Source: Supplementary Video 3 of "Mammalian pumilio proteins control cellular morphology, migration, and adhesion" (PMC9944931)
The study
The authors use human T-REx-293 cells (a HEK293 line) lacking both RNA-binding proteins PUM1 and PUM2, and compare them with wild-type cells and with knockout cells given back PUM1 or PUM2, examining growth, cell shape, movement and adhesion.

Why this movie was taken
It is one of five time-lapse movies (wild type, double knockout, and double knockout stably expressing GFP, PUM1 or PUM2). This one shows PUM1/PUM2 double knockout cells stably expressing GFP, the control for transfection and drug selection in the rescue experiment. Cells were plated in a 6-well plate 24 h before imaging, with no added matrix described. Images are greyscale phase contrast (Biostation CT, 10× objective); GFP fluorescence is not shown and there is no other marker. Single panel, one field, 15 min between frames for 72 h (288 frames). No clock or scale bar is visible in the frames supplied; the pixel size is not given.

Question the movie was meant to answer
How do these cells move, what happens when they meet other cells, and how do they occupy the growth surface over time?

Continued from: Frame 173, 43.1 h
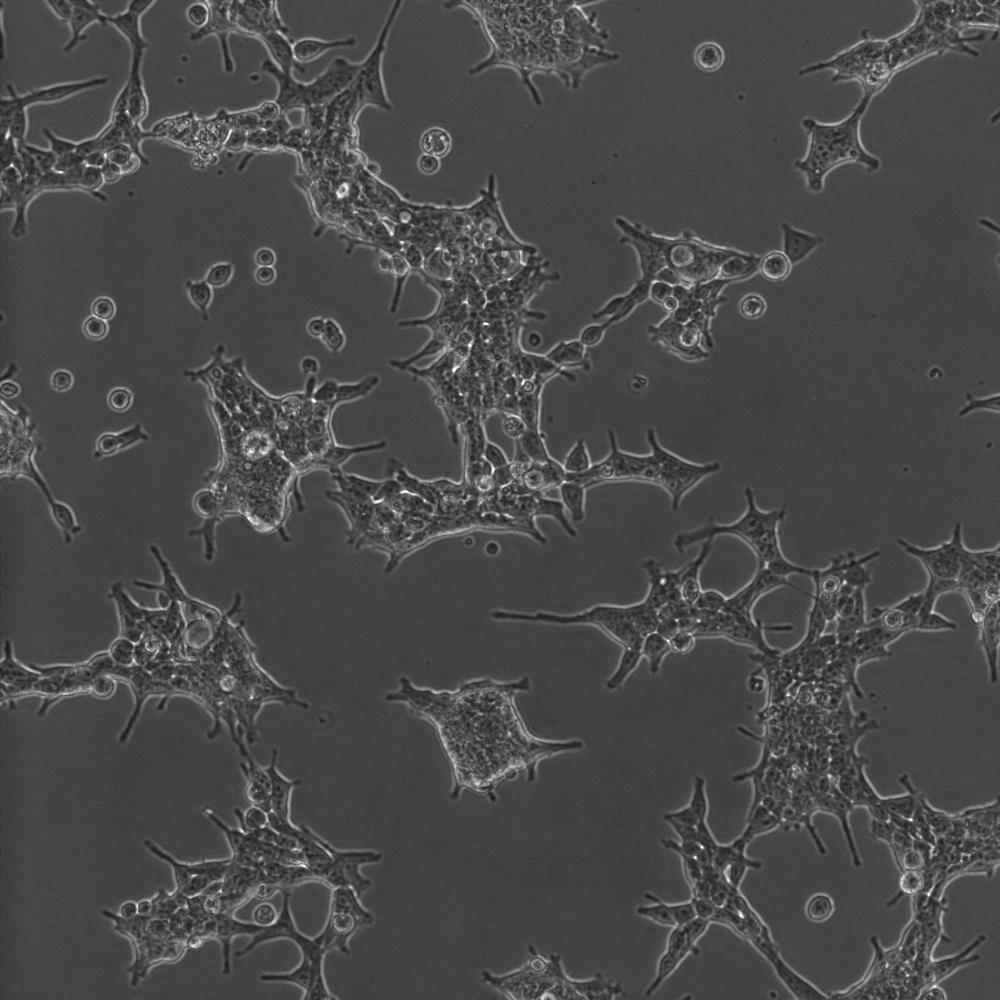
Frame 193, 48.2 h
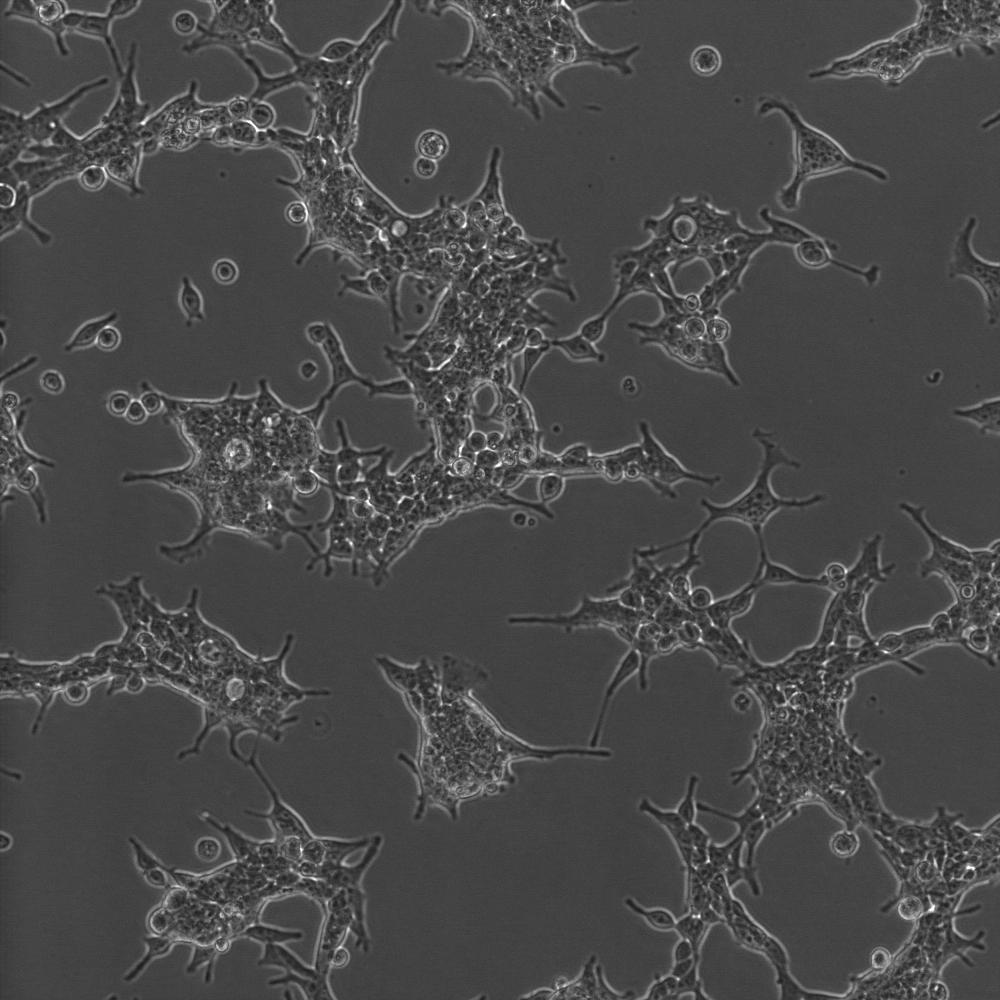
Free cells and protrusions are now turning short-lived contacts into lasting bridges. The left-hand group spreads its bulging knob into a flat, spiked sheet by about 45.7 h. Beside it, a free doublet attaches to the group's upper arm by 44.9 h and elongates; that arm reaches the giant-cell network by 45.7 h. A second link forms at the network's lower arm by about 46.4 h, and both persist at 48.2 h. Two anchors probably share the traction that broke earlier single bridges. The group's opposite corner also collects several round cells.

Farther down, the square group and the right-hand group extend long, thin processes whose tips appear to meet by 47.4–48.2 h, though this may not last. The two lower-left groups stay joined by a thin process.

The tethered upper-right cell breaks free yet stays broadly spread, so its flat shape does not depend on tension from neighbours, unlike many earlier detached cells.

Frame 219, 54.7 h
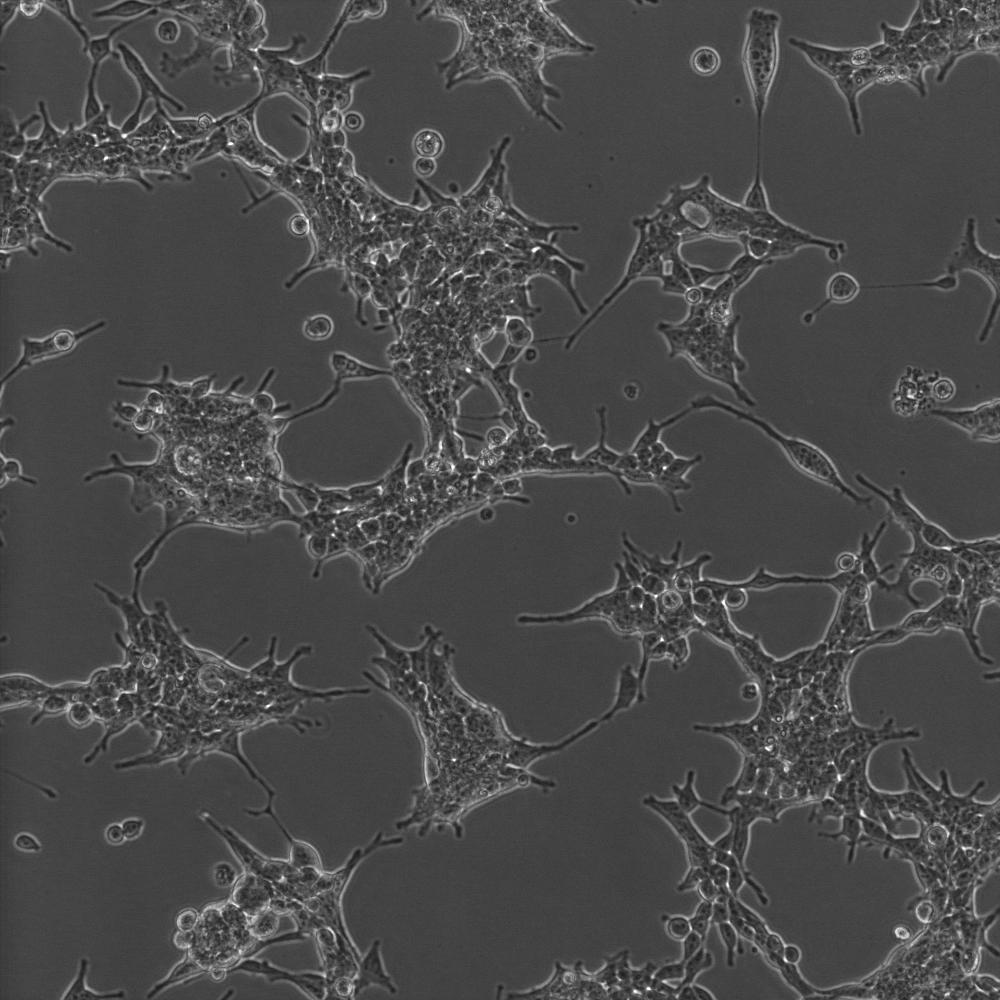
The groups now hold several bridges at once, and tension thins these instead of snapping them. Both links between the left-hand group and the giant-cell network survive, though the group's edge pulls back, widening the gap between them and drawing the upper link into a slender strand. The doubtful contact between the square and right-hand groups has also lasted, with a spindle cell along the bridge by 52.4 h. The left-hand group's lower process reaches the lower-left group by about 52.4 h and holds.

Some bridges come from moving cells. The free triangular cell touches the ringed group by 50.4 h, becomes a spindle and moves away on a lengthening thread, probably because that attachment resists release. The star cell leaves the right-hand group, narrows and reaches the network's side arm. Conversely, the ringed group loses its broad link to the network and sheds a cell, which rounds up.

In the lower-left group, cells bulge into a knob of spheres, through contraction or blebbing; death is unproven.

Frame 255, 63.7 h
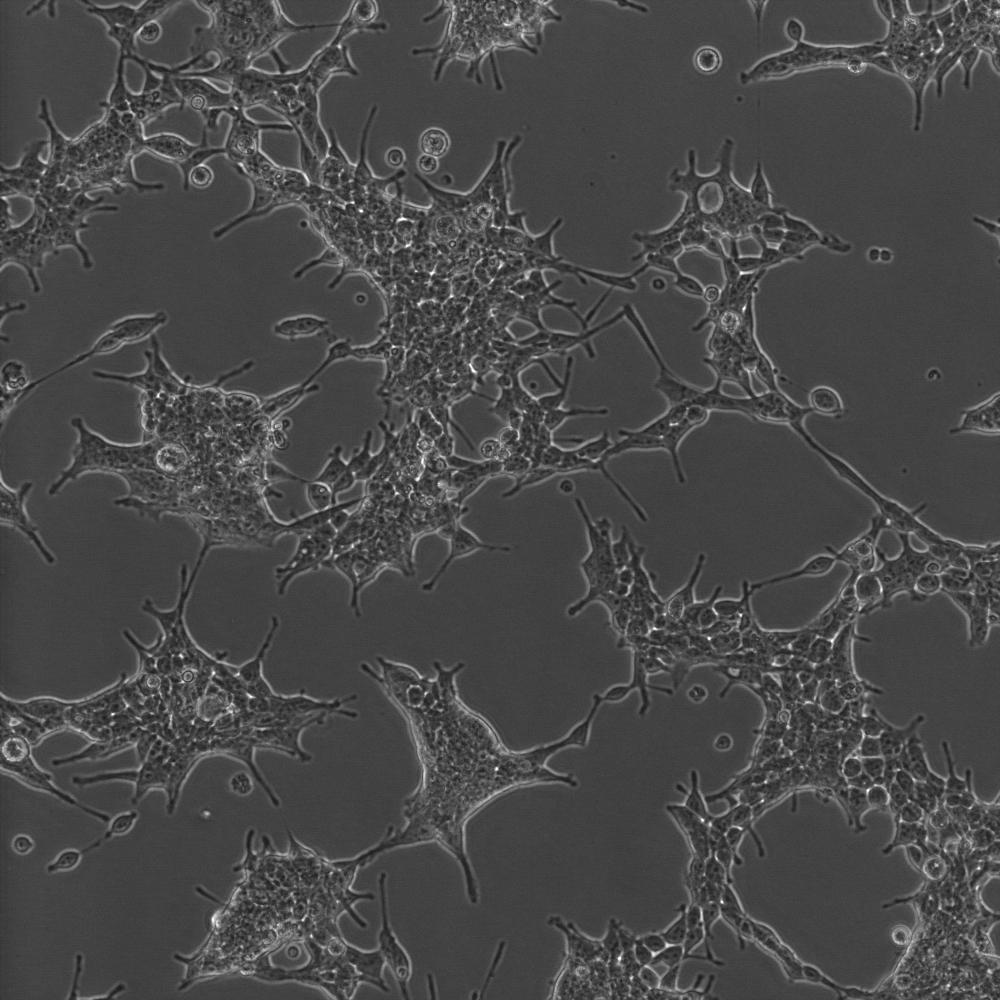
The groups are now joining across the field into one branched network as bridging cells give protrusions lasting anchors. The spindle cell keeps the network's side arm linked to the right-hand group, and the arm widens around it. The ringed group touches the network on one side by about 60.7 h and meets the arm from above by 62.2 h. The square group is also joined to the group with the knob by about 55 h, and both its links hold.

The right-hand group's open loop fills between about 60.7 and 63.7 h as its outer star draws in, probably through contraction along shared junctions. Conversely, the upper-left band thins to nearly a single-cell bridge, and the lower-left group's process lets go of the knob group.

The knob's spheres largely disappear into a spread mass, so reversible rounding or blebbing now seems likelier than death. The lone round cell beside the left-hand group elongates by 60.7–61.5 h, again regaining attachment. Large areas of the surface remain empty.

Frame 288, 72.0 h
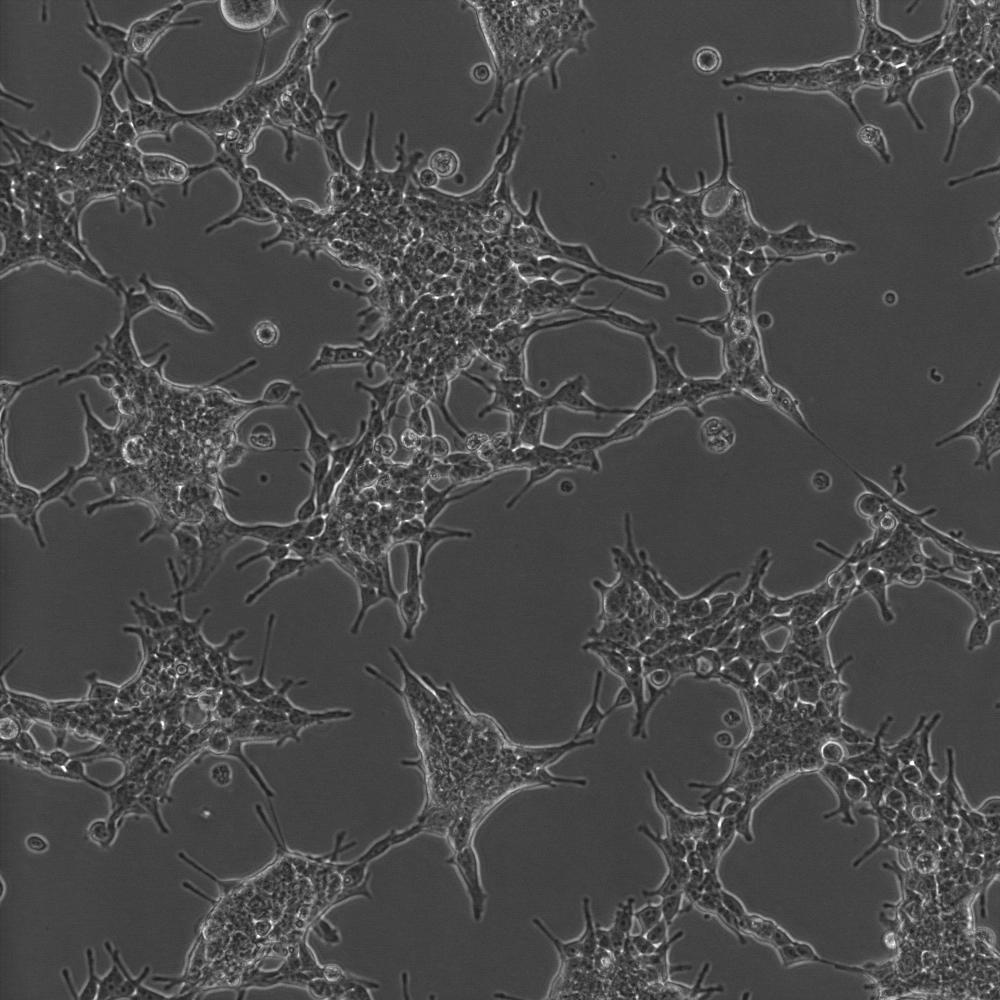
The groups are still trading contacts: new bridges form while overstretched ones fail, so the population ends as a branched network rather than a sheet. The top-centre group reaches the giant-cell network by about 70.7 h, and the left-hand group meets the upper-left edge group by 72.0 h. That arm also captured the spindle cell at about 65.2 h, where it rounded and then re-elongated. Conversely, the left-hand group's upper link parts between 70.7 and 72.0 h, leaving its end cell rounded, while its lower link holds. The side arm's bridge to the right-hand group thins to a thread, so I was too ready to call these anchors lasting.

The lone elongated cell rounds again by 69.2 h and is still single at 72.0 h; weak attachment or entry into mitosis would both explain it. A free cluster of spheres near the side arm probably includes dying cells.

Over 72 h the cells roughly double the area they cover, from about 22% to 46% of the field, while separate objects fall from about 100 to about 20. Division and merging have therefore enlarged the groups far more than individual migration has dispersed them. Attributing this to PUM loss needs the wild-type and rescue movies.

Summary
Cell-cell adhesion, substrate adhesion and actomyosin contraction shape this population, while division enlarges it. At 0 h, many cells are round and poorly spread. Drift, collision and division build small groups, whose contacts form within an hour or two but often break. Covered area stays near 22% of the field until about 13 h although separate objects halve, so early change is mostly merging. Some rounding is reversible loss of attachment, but other spheres are in mitosis. Equal divisions are clear (for example 3.8, 12.0, 12.8, 37.4 and 43.1 h), while four rounded cells cleave into three lobes (9.3, 11.8, 12.0 and 34.1–34.4 h) and then wholly or partly draw back together. The giant cell rounds by 2.5 h and never visibly divides. Its cluster fragments near 16.6 h, probably through death of some cells.

By 22.8 h, the surrounding living cells link three groups into a branched network. By 43.1 h, larger cohesive groups extend long arms; from about 48 h several bridges often share the load, although some still thin or part. At 72.0 h, dense, thick-looking islands covering about 46% of the field are joined by narrow cords around large empty areas. Proliferation probably supplies most of this growth, but cells also enter from outside the field.

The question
The movie answers the question partly. Single cells mostly change shape in place, drift or round up, and persistent crawling is rare (one cell, 35.4–40.1 h). When cells meet, they usually adhere and merge; a contact may then last, stretch or snap, and the crawling cell stops and rounds. The population occupies the surface as growing islands that reach toward each other, rather than as dispersed cells or an even sheet. The frames at 0, 12.5, 22.8, 43.1 and 72.0 h show this progression. In the companion movies, one field each, coverage over 72 h rises from about 17% to 96% in wild type, 15% to 46% in the parental double knockout, 26% to 84% with PUM1 and 23% to 78% with PUM2. The islands and gaps therefore belong to the knockout rather than to GFP or selection, and either protein largely restores filling. Starting densities differ, and one untracked field cannot separate slower division from weaker spreading. Losing PUM1 or PUM2 slows G1/S progression in colorectal cancer cells (PMC8956581), which would fit slow growth here.

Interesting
Three-way cleavage followed by furrow regression recurs here. Three of those cells had been spherical for about three to four hours and the other for about two and a half, whereas some equal divisions followed rounding of only 0.5–1.5 h. In other cells, division into three followed by fusion yields multinucleated cells (PMC4891019), which could explain the large flat and giant cells. PUM targets are enriched for chromosome-segregation genes (PMC4947167), but lobed cleavages also occur in the wild-type and rescue movies, so a PUM effect is unproven. I am confident of the cleavages, less of their cause. Histone and tubulin reporters and DNA content across all five lines would test it.

Group membership may stabilise spreading. Round single cells persist at 43.1 and 72.0 h beside flattened group edges, some for many hours without dividing. Cells may share matrix or traction, or weakly attached, arrested or dead cells may simply fail to join. I am moderately confident of the pattern, less of the cause. Paxillin imaging, fibronectin coating and E- or N-cadherin blocking would test it.

Large groups develop smooth, concave edges between pointed anchors, clear at 43.1 and 72.0 h. This suggests actomyosin cables spanning several cells, which could hold gaps open. I am confident of the shape and moderately confident of tension. Laser cutting, F-actin and myosin imaging, and low-dose blebbistatin would test it.

